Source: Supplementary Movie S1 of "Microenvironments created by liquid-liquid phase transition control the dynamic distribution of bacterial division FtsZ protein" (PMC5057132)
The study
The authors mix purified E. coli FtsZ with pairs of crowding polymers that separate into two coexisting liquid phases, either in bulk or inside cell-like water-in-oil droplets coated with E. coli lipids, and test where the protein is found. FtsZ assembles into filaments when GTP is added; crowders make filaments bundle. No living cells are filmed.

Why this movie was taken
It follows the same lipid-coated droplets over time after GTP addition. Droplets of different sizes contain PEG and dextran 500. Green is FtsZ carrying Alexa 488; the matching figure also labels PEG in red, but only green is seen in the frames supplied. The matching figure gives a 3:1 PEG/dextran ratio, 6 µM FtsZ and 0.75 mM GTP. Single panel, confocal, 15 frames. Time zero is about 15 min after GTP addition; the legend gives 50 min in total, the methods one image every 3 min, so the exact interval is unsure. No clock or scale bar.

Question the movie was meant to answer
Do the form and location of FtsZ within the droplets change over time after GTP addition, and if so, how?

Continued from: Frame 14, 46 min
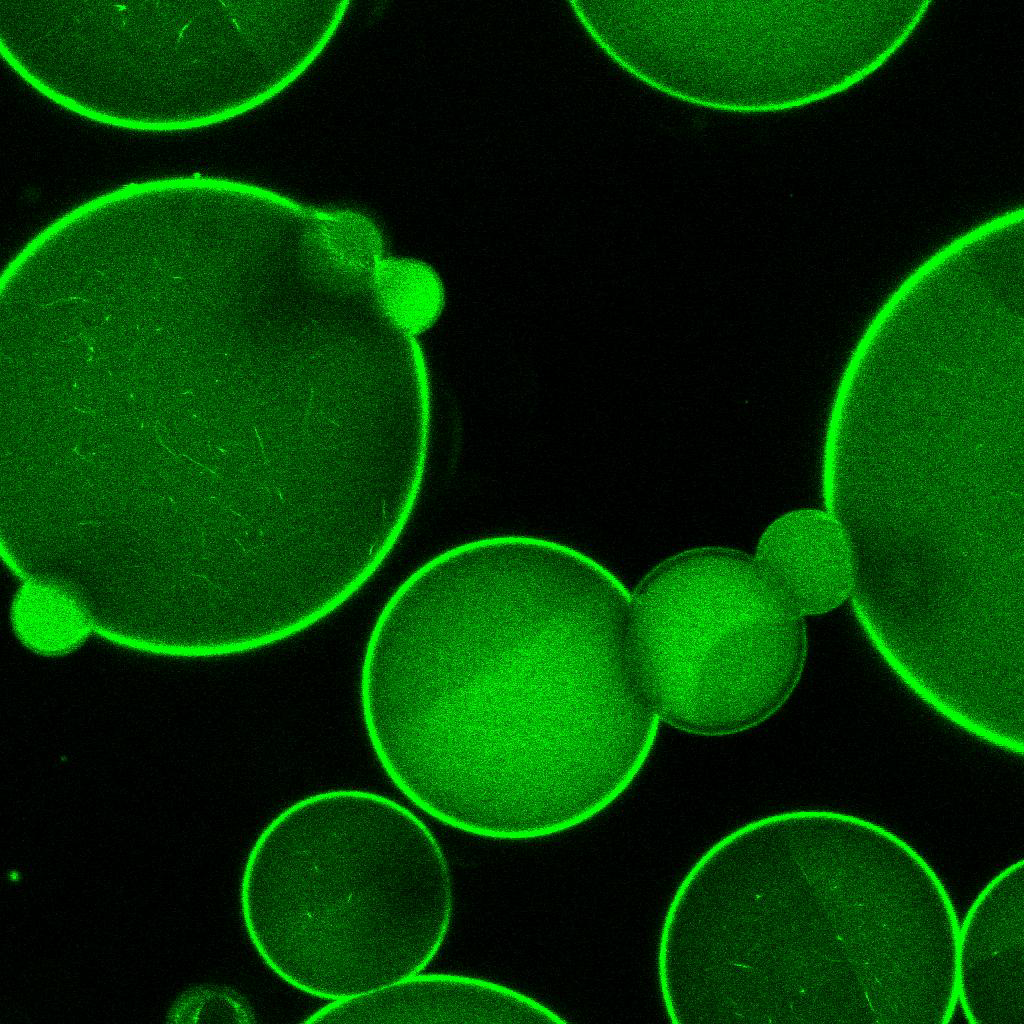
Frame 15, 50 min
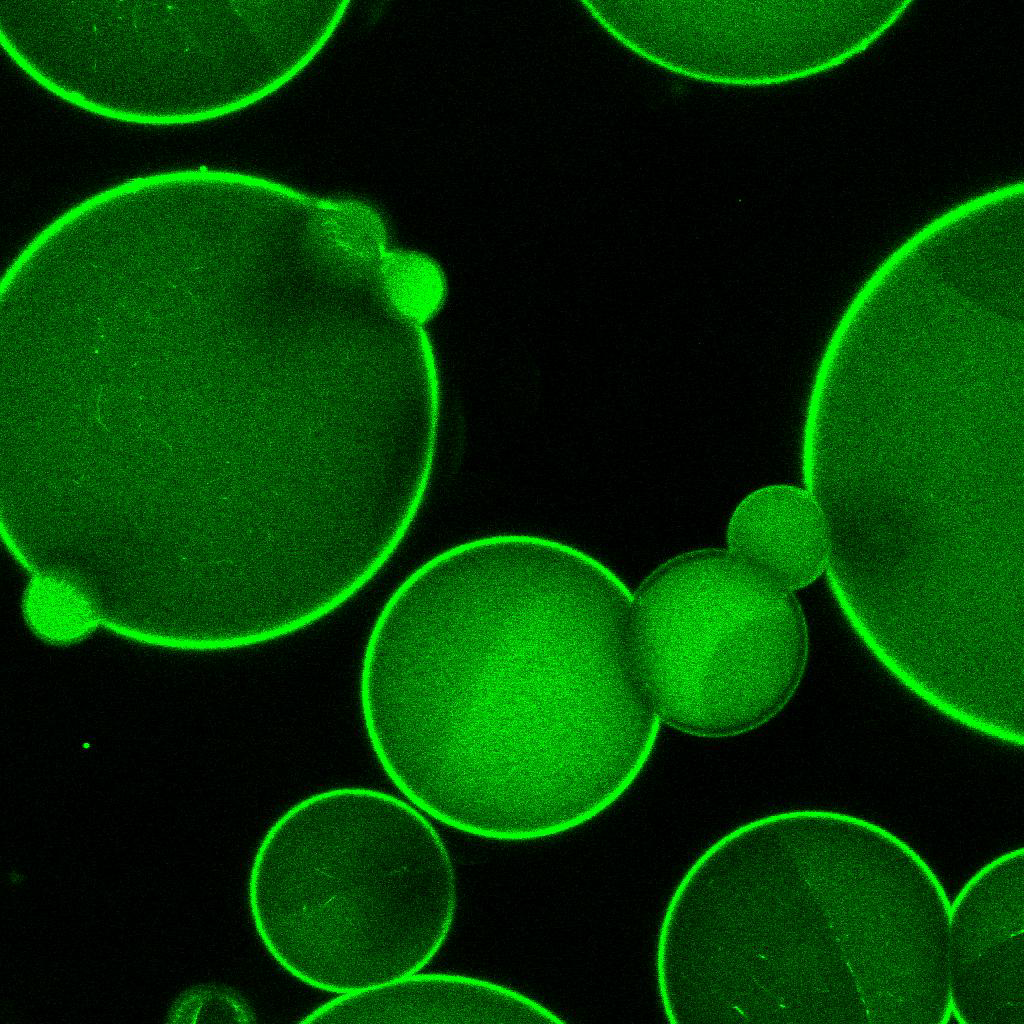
FtsZ ends the movie almost fully disassembled in this optical section, probably because spent GTP no longer replaces the subunits that filaments lose. The large droplet with small neighbours, the last to hold bundles widely, now keeps one faint curved bundle and a few specks at nearly unchanged cross-section. Across the movie, diffuse signal rose as bundles vanished, roughly 2.5-fold in the FtsZ-poor phase of the mid-sized droplet, while the droplet that never showed bundles stayed level. That argues against bleaching or brighter imaging; without fresh GTP the cause remains inferred.

The opposite large droplet has no clear bundles, and more of its inner boundary is now in view: a step in diffuse FtsZ without a bright line. This supports two separate behaviours: a modest phase preference survives disassembly, whereas the interface line goes with the polymer.

Breakdown is not synchronous. The lower droplet keeps beads along only part of its interface, the rest now a bare step, and short bundles mainly on its dimmer side. The former comb-row droplet retains a few short bundles. Both are comparatively dim, consistent with low FtsZ content slowing GTP consumption. The droplet at the upper edge also keeps short pieces.

The lipid edge remains bright in the large and dim droplets but not in the mid-sized one or the two smaller ones that cleared early, so membrane location outlasts the visible network only in part, as far as one section can tell.

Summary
FtsZ polymerises with GTP, and hydrolysis makes its filaments turn over. Crowding by PEG and dextran gathers them into visible bundles, distributed between two liquid phases, their interface and the lipid edge. At 0 min, about 15 min after GTP addition, most droplets hold bundles, densest in one phase, with lines along several interfaces. Networks in the large droplets look denser by 7–11 min, perhaps through bundle sticking or a shifted focal plane. Net loss follows: a small bright droplet loses nearly all its bundles by 14 min, and the mid-sized droplet's bundle cover halves between 11 and 18 min at steady cross-section and is gone by 36 min. Large droplets decline from 11 min onward, with sparse bundles at 39 min and few or none at 50 min. Diffuse FtsZ rises as bundles vanish, while a droplet that never showed bundles stays level, so disassembly is favoured over bleaching. GTP depletion is the probable cause; related work reports FtsZ polymer disassembly when GTP is exhausted [PMC9670838]. Unequal diffuse FtsZ still marks the phases at the end.

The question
Yes: FtsZ changes from bundled networks to mainly diffuse protein, and its location changes in part. The movie answers clearly on form: compare 0–11 min with 25, 39 and 50 min, especially in the mid-sized droplet. On location, bundles and interface lines are largely lost and FtsZ spreads into the poorer phase: the difference between phases in the mid-sized droplet falls from about 2.5-fold to 1.3-fold by 25–32 min, then holds. The lipid edge stays bright in large and dim droplets but fades in the mid-sized and two smaller ones, which is hard to separate from section height. A later z-scan of the same field (Movie S2) shows remnant bundles at other depths, some along interfaces, so one section overstates completeness. PEG is not shown, so phase identities are inferred, and bright bundles and edges are partly saturated. Without a fresh-GTP or GDP control, the cause is untested, and the uncertain interval makes the times approximate.

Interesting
First, disassembly is asynchronous, and droplets that start brighter generally clear before dimmer ones. Higher FtsZ content may exhaust GTP sooner. The PEG/DNA movie (S3) is similar: one small, bright droplet clears while others keep bundles. Confidence is moderate; calibrated FtsZ content, varied FtsZ:GTP ratios and a GTP-regenerating system would test this.

Second, polymer at the interface can outlast that beside it: the mid-sized droplet's last bundles lie there, the comb-like row persists to 43 min, and the lower droplet keeps beads along part of its line at 50 min, with short bundles mainly on its dimmer side. Adsorption or different crowding may slow subunit loss. Confidence is low to moderate; z-stacks with labelled PEG, and disassembly rates in each separated phase, would test it.

Third, the lipid edge fades in the droplets that clear early, as if bound FtsZ joined the diffuse pool. Yet in the later z-scan the mid-sized droplet's edge is bright in sections below its widest plane and weak at and beyond it, and its neighbour's edge also weakens with depth. Edge loss is therefore uncertain and may be largely a matter of section height. Confidence is low; unsaturated z-stacks with a lipid dye at each time, GDP-only droplets and photobleaching recovery would settle it.

